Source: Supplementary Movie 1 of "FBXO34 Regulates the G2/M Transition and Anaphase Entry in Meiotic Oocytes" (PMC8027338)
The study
The authors deplete FBXO34 with a morpholino, or overexpress it, in mouse oocytes and test what this does to meiotic maturation. Oocytes from 6–8-week-old ICR mice are collected at the germinal vesicle (GV) stage, held there with the inhibitor IBMX, and then released from it.

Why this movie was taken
It is the control for a matching movie of FBXO34-depleted oocytes. Oocytes were injected with CCNB1-GFP mRNA, incubated for 2 h and released for live confocal imaging in M2 medium. Green is CCNB1-GFP (cyclin B1, the regulatory subunit of maturation promoting factor); no other marker is stated. Single panel. The printed clock runs from 0:00:00 to about 1:12:12. The paper's figure legend gives 10 min between images, but the file has about 32 distinct frames, so the movie's interval is uncertain. Scale bar 20 µm. The frames carry no treatment label; control is taken from the caption and file number.

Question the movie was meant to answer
Where is CCNB1-GFP in a control oocyte after release, and does its distribution change over time?

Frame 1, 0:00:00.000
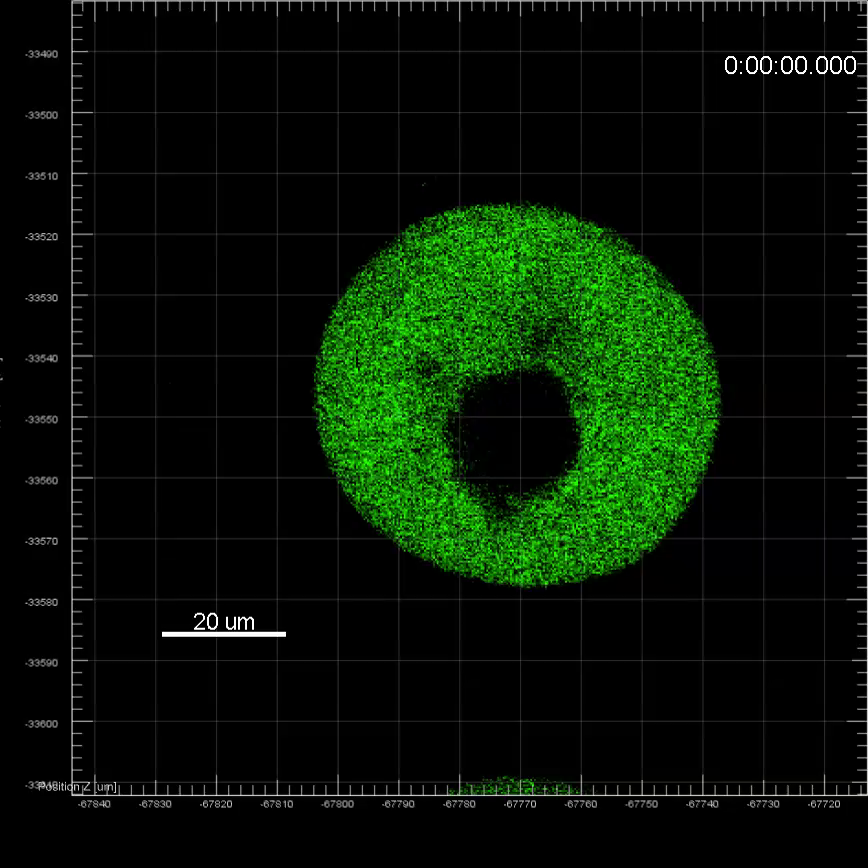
This mouse oocyte is at, or very near, prophase I arrest: CCNB1-GFP fills its cytoplasm but is almost absent from a roughly 22 µm compartment, which is most likely the intact germinal vesicle (GV), the oocyte's large nucleus. No DNA or envelope marker confirms this, but such a sharp boundary suggests the nuclear envelope still separates the two compartments. Smaller dim patches beside the GV are probably organelle-rich regions that exclude the reporter.

From other work, high cAMP keeps PKA active in arrested oocytes, which favours inhibitory phosphorylation of CDK1 by Wee1B/Myt1 and restrains CDC25B, while APC/C-Cdh1 limits cyclin B1 (PMC5394759). IBMX sustains this arrest by blocking cAMP breakdown. After washout cAMP falls, CDK1–cyclin B1 (MPF) becomes active, and cyclin B1 accumulates in the nucleus shortly before GV breakdown. Cyclin B1 shuttles, so the empty GV probably means CRM1-dependent export outpaces import.

The movie tests whether that balance tips in a control oocyte, giving a baseline for cells lacking FBXO34, an F-box protein expected to select substrates for SCF ubiquitin ligases. The reporter comes from injected mRNA, so its brightness reflects synthesis as well as degradation, and it shows where cyclin B1 is, not whether CDK1 is active.

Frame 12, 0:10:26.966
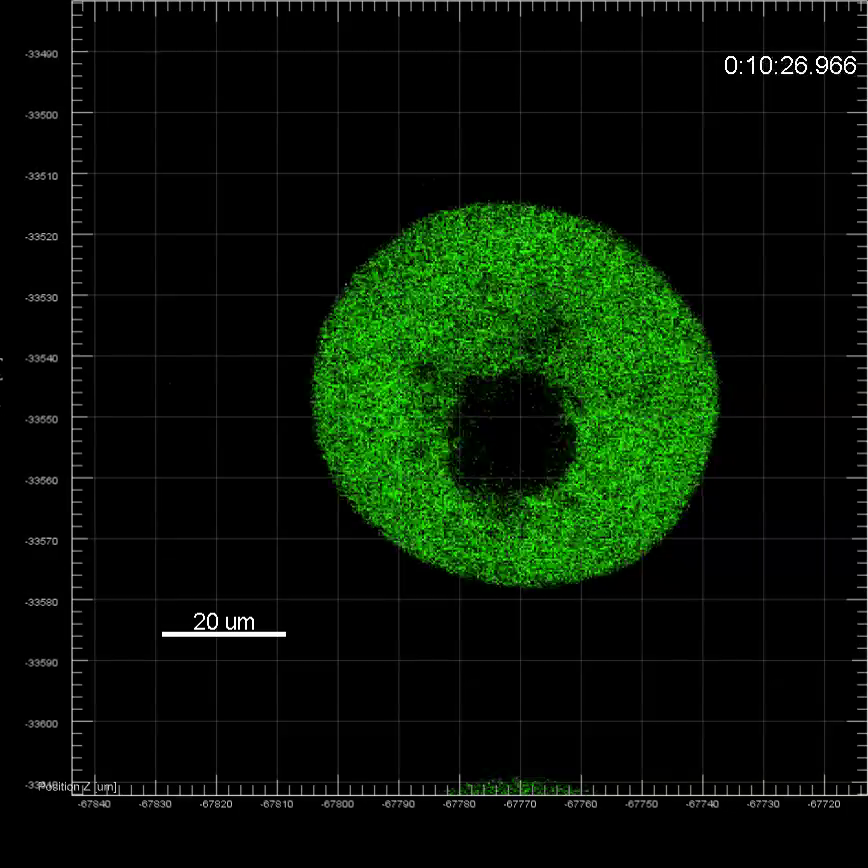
The oocyte still holds CCNB1-GFP in its cytoplasm: the probable GV stays dark and well bounded, so neither clear nuclear accumulation nor mixing of the two compartments has occurred. Sparse signal has appeared in the outer few micrometres of the GV, above the background outside the cell, while the centre is still empty. It could be a first trace of import, but light from cytoplasm just above or below the section, after a small change of focus or nuclear shape, would look the same. Continued exclusion fits export still outpacing import, with the envelope intact and MPF probably not yet committed to entry into meiosis I.

The surroundings of the GV have altered slightly. The dim patch on its side nearest the cell surface has partly filled with reporter, and its outline is a little different. Organelles may have moved or the nucleus turned, though a small focus shift could do the same. The noise pattern repeats until the latest image, so these frames probably give only two real time points and cannot show how fast the change occurred.

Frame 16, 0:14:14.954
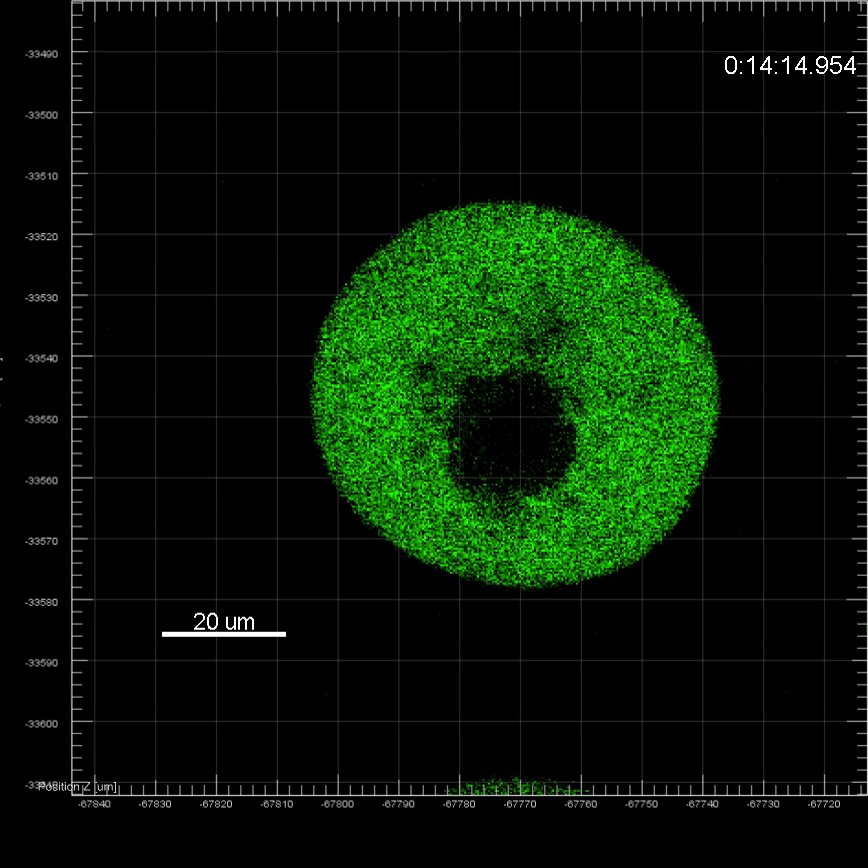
The oocyte shows no detectable redistribution of CCNB1-GFP over these four minutes. The probable GV keeps its size, shape and sharp edge, the surrounding cytoplasm stays evenly filled, and the dim patches beside the GV hold their places. This steadiness fits an intact envelope with cyclin B1 export still ahead of import, but the grain looks nearly the same throughout, so the movie is probably repeating one scan and the stability may be a single observation.

Faint specks lie inside the GV, densest just within its margin and thinning to almost none at the centre. The empty field outside the cell has far fewer, so they are probably real fluorescence: either a trace of reporter entering the nucleus or light from cytoplasm lying just above and below the section. They do not build up in this interval. A real shift toward nuclear entry should raise the whole GV steadily relative to the cytoplasm, and that has not begun visibly here.

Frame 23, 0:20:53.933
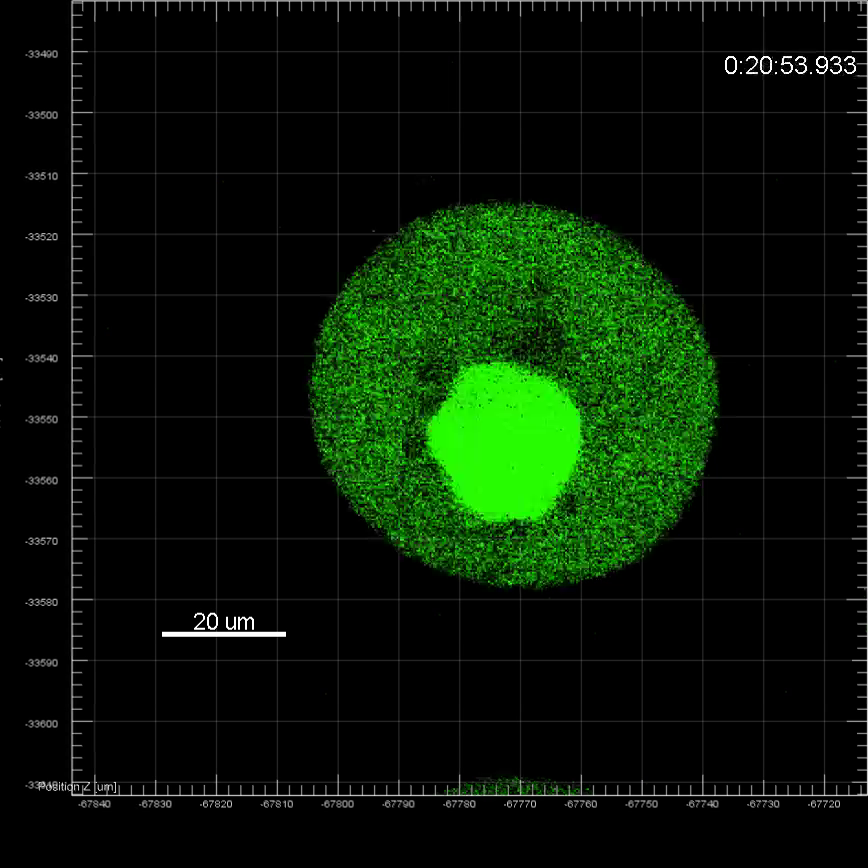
The oocyte has switched cyclin B1 from cytoplasm to nucleus. After remaining nearly empty through 0:18:59, the GV is full of CCNB1-GFP by 0:20:53, while the cytoplasm has dimmed by about a fifth. This concentration inside a sharp boundary strengthens its identification as the nucleus and suggests the envelope still separates the compartments, so GV breakdown is not yet evident.

In other work, phosphorylation of cyclin B1's cytoplasmic retention region weakens CRM1 export (PMC3594322) and favours import, and active CDK1 reinforces the switch. That probably happens here, although CDK1 activity is not measured. Cytoplasmic dimming points to transfer: the GV is only about 6% of the oocyte's volume, so a modest cytoplasmic loss could enrich it severalfold without new synthesis.

The GV looks about 25 rather than 21–22 µm wide, but its saturated signal may exaggerate swelling and hides the true peak. With repeated scans, the jump probably spans one imaging interval, so its speed is unknown.

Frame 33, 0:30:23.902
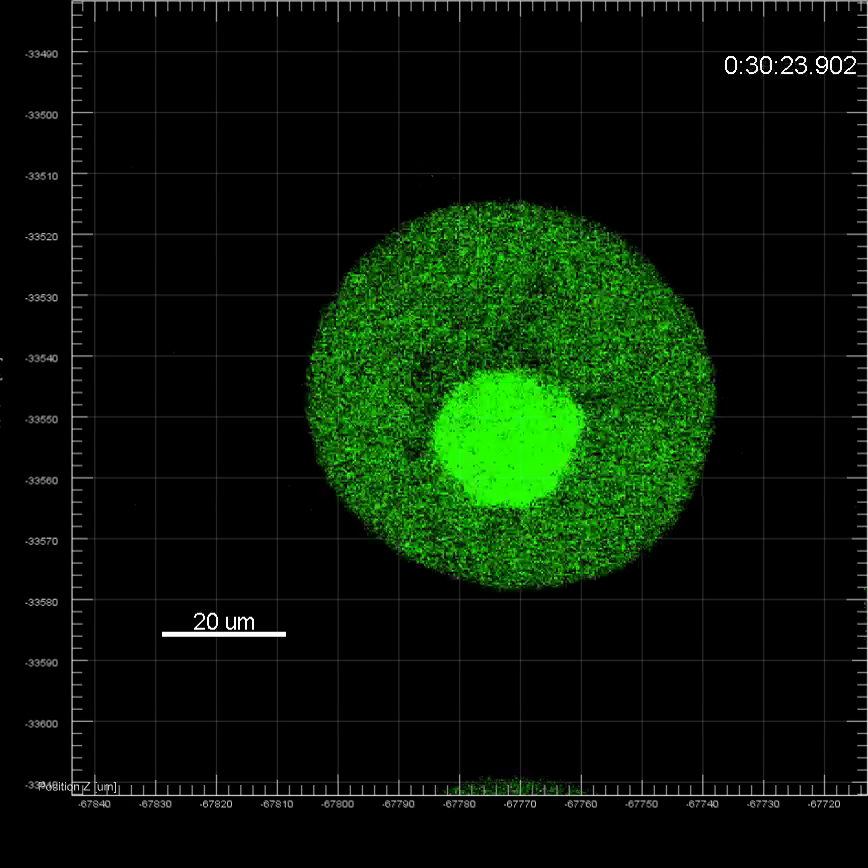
The oocyte still concentrates CCNB1-GFP in its GV, but the nuclear pool may have passed its peak. After a repeated scan through 0:28:29, the new scan at 0:30:23 shows a less saturated nucleus with more dim points, and its outline is grainier. The GV section has also shortened from about 26 to 22 µm along one axis, while its width barely changes, so its area is about 17% smaller.

In other work, mouse oocytes with chromatin around the nucleolus lose about 12% of their nuclear area just before GV breakdown (PMC4016838), so this may be the same contraction. The envelope could also be folding or starting to leak as active CDK1 disassembles pores and lamina. The strong nuclear–cytoplasmic step argues against complete breakdown, because CCNB1-GFP would then spread through the cell. The cytoplasm does not clearly brighten, but given its much larger volume, modest leakage could be hidden there.

A focus shift remains a real alternative: the dim perinuclear patch on the cell-centre side has also partly filled. Bleaching alone would not explain the shape change. A later scan should show whether the nuclear loss continues.

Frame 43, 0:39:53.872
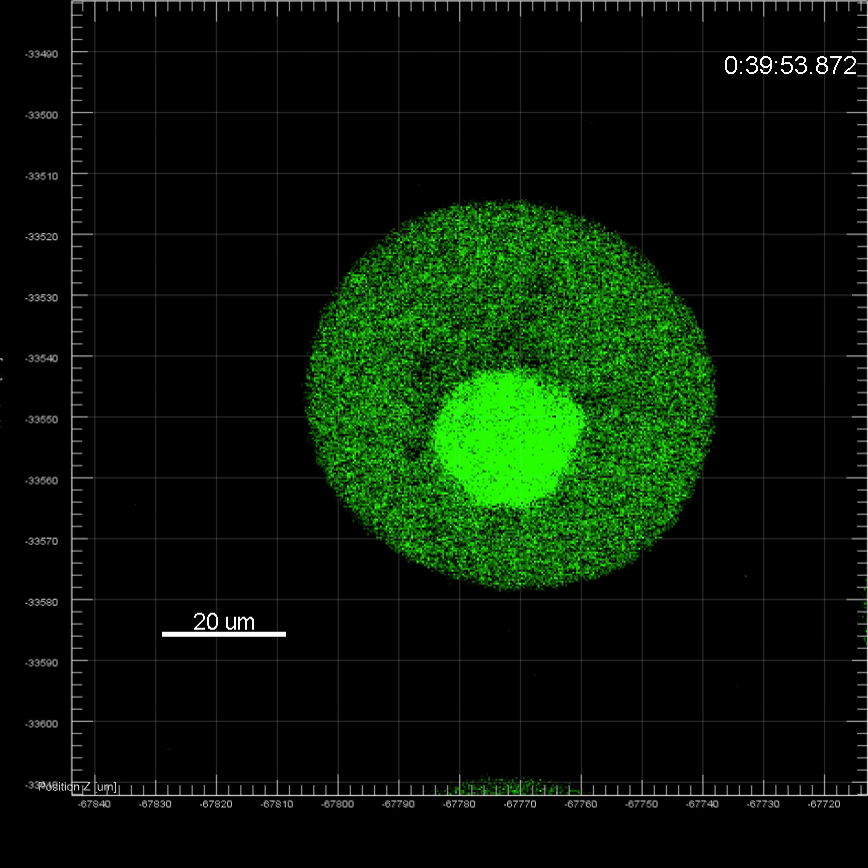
The oocyte shows no further redistribution of CCNB1-GFP: the GV still holds the concentrated pool behind a sharp step to the cytoplasm, so the envelope probably still limits mixing and GV breakdown is not evident. The angular nuclear outline and the perinuclear dim patches keep the same shape and place for over nine minutes, which suggests one repeated scan rather than proven stability. New scans have appeared near 10, 20 and 30 minutes on the clock, matching the legend's 10-min interval. If so, nuclear entry took place within about 10 minutes, and only one scan so far shows the reshaped GV.

The nuclear pool remains a little weaker than when it was first loaded: about four-fifths of its core reaches the display limit, against nearly all of it in the scan first seen at 0:20:53. That difference survives as the grain sharpens, so it supports a nuclear pool past its peak, or a slightly different focal plane. Folding, pre-breakdown shrinkage, early leakage and a focus shift remain unresolved.

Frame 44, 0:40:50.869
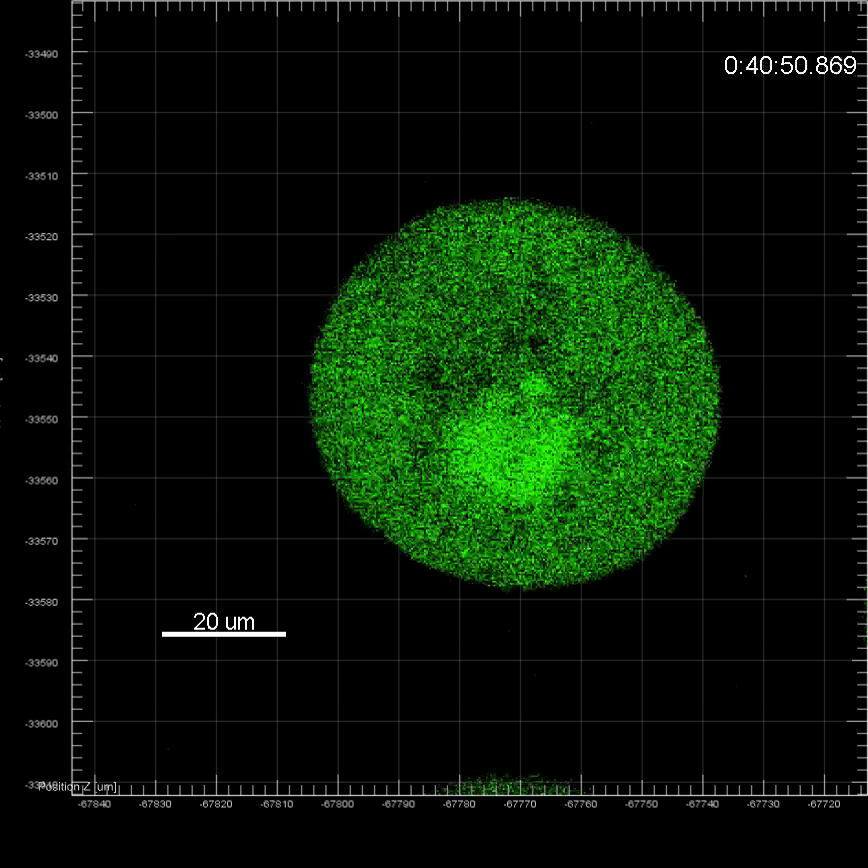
The oocyte is now losing its nuclear barrier, so GV breakdown is probably under way. CCNB1-GFP in the GV has fallen from saturation to about 1.7 times the cytoplasm, its sharp edge has become ragged and graded, and the cytoplasm is about 3% brighter. Together these favour release over nuclear degradation, which alone should leave a sharp edge and no cytoplasmic gain. The gain is small, though: the cytoplasm has recovered only about a fifth of what it lost during nuclear entry, so some loss of reporter or a change of focus may add to the release. A grazing optical section could blur the edge, but the cell outline barely changes.

In other work, active CDK1 dismantles pores and lamina, and mixing follows. Freed cyclin B1 should cross this distance within about a minute, so the remaining excess suggests very recent or partial rupture, binding around the chromosomes, or a former nuclear space still poor in organelles. A bright spot about 4 µm wide on the cell-centre side could be escaping nucleoplasm or a binding site such as a microtubule-organising centre; no marker tells which.

The reshaped GV at 0:30:23 now looks more like a prelude to breakdown. With scans about 10 minutes apart, rupture could have begun any time since then.

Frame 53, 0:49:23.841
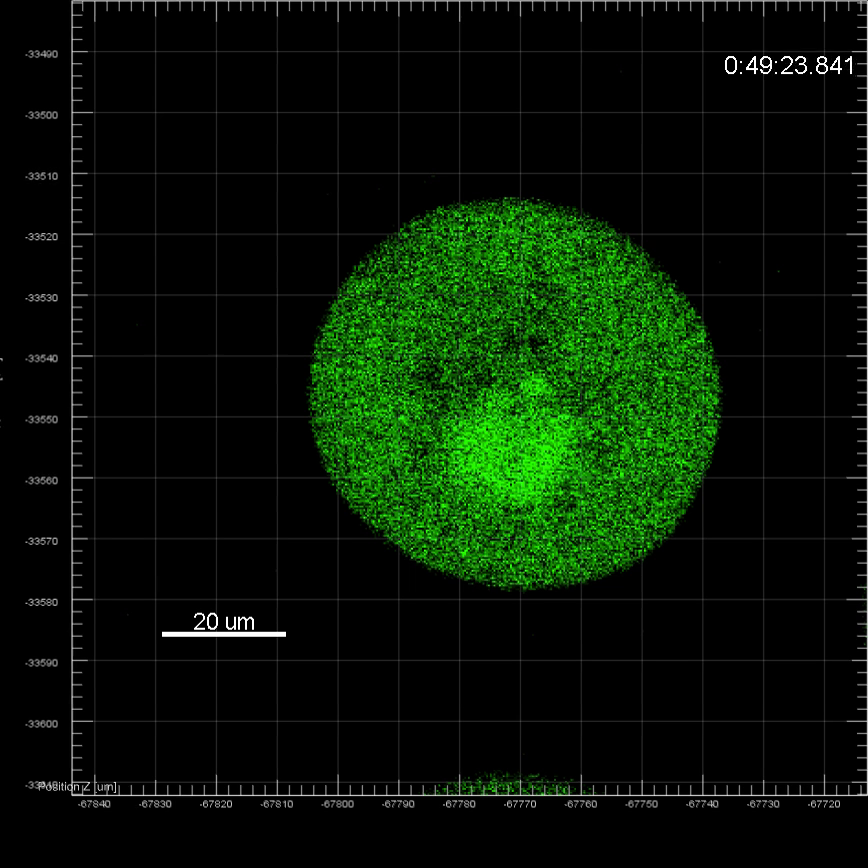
The oocyte shows no further redistribution of CCNB1-GFP: the former GV region keeps its modest excess and ragged edge, and the small bright spot on its cell-centre side stays put. Even the grain largely repeats, with only slight sharpening, so this is probably still the single scan that first appeared near 0:40, and the interval says nothing about how fast GV breakdown proceeds.

In particular, the lasting excess is not evidence that cyclin B1 is being held there. If the pause were real, freely diffusing protein should have evened out well within nine minutes, so binding, a surviving barrier or a lasting difference in accessible volume would be needed to explain it. The next independent scan can help separate these: near-uniform signal would mean this scan probably caught a partly ruptured nucleus, whereas a persistent excess would favour retention or organelle exclusion around the chromosomes.

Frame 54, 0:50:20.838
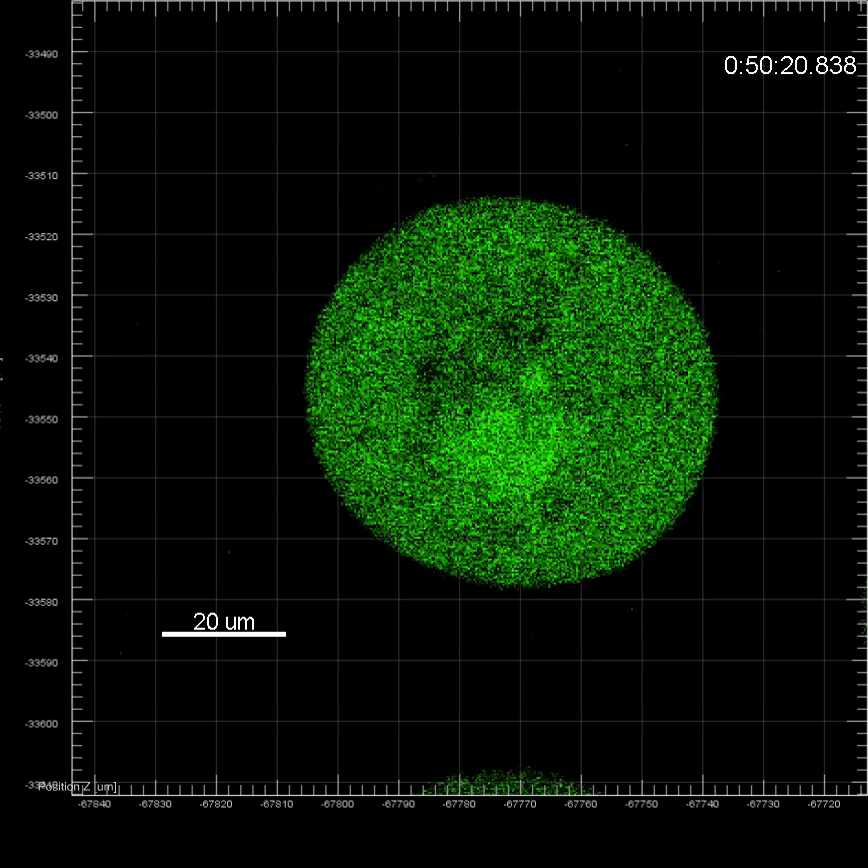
The oocyte is moving closer to a single mixed compartment: in what looks like a fresh scan, CCNB1-GFP in the former GV has dropped again, from about 1.7 to 1.5 times the cytoplasm, and now grades into its surroundings. This fits GV breakdown, with released cyclin B1 spreading through the cell. The cytoplasm does not brighten; it is about 2% dimmer. The gain expected from so small a volume is only about 1%, so the frames cannot separate dispersal from some loss of reporter.

The pool has not evened out, however. Two apparently independent scans about 10 minutes apart both show an excess, whereas freely diffusing protein should equalise within about a minute. Very recent rupture alone therefore no longer explains it. Weak binding around the chromosomes, envelope remnants, or a nuclear space that organelles are only gradually invading are more likely; the last would make the region brighter without any retention.

The small spot on the cell-centre side persists while the main pool has receded from it. My suggestion of escaping nucleoplasm now looks unlikely, because a plume would have dispersed. A binding site, possibly a microtubule-organising centre, fits better, though it remains unmarked.

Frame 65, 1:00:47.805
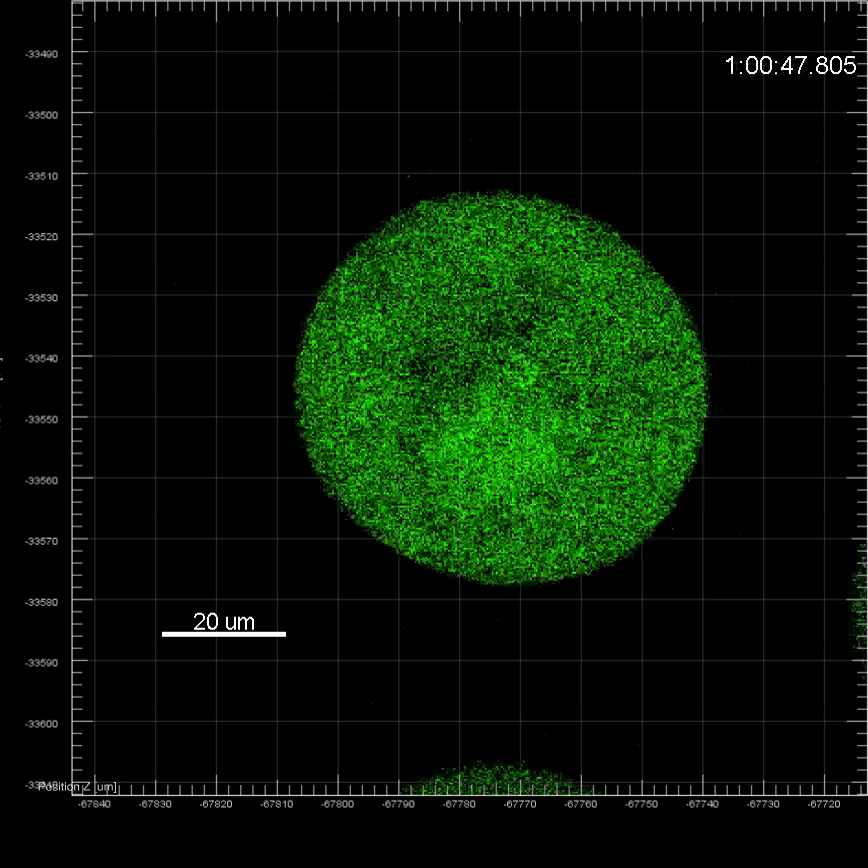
The oocyte continues to even out its cyclin B1: in a fresh scan by 1:00:47, the excess in the former GV is fainter, about 1.4 times the cytoplasm, with no traceable border, but it covers much the same area as before. The cytoplasm does not clearly brighten, but its volume could hide so small a gain.

Three scans about 10 minutes apart now show a declining excess, far slower than free diffusion. That suits organelles gradually invading a nuclear space whose envelope has gone, or weakly bound cyclin B1 gradually letting go; surviving envelope seems less likely without an edge. The dim perinuclear patches have lost only a little contrast, so there is no clear sign that cytoplasm is mixing there; the cell has shifted by about 2 µm and a focus change could account for it.

The small bright spot has faded but remains as a faint cluster on the cell-centre side. It still fits a local binding site, possibly a microtubule-organising centre, although a small organelle-poor pocket would look the same. Nothing suggests wholesale cyclin B1 destruction, which in other work comes hours later, at the exit from meiosis I.

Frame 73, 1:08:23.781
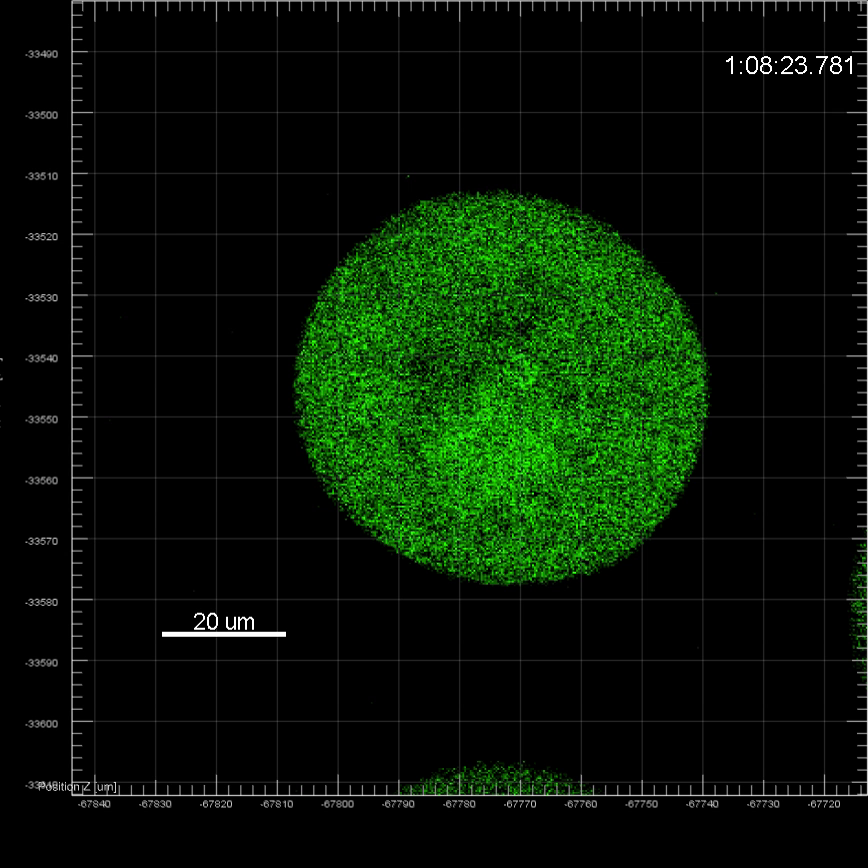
The oocyte shows no further redistribution of CCNB1-GFP: the borderless excess in the former GV region, the dim patches and the cell outline all keep their places. The coarse pattern stays the same and only the grain sharpens, so this is probably still the scan that first appeared near 1:00. It therefore cannot show whether mixing has stopped, or whether the remaining excess reflects weak binding or space that organelles have not yet filled.

The faint cluster on the cell-centre side also stays where it was, which adds no independent evidence for a stable binding site because the scan is the same. Reporter remains abundant throughout the cell, giving no sign of wholesale cyclin B1 destruction.

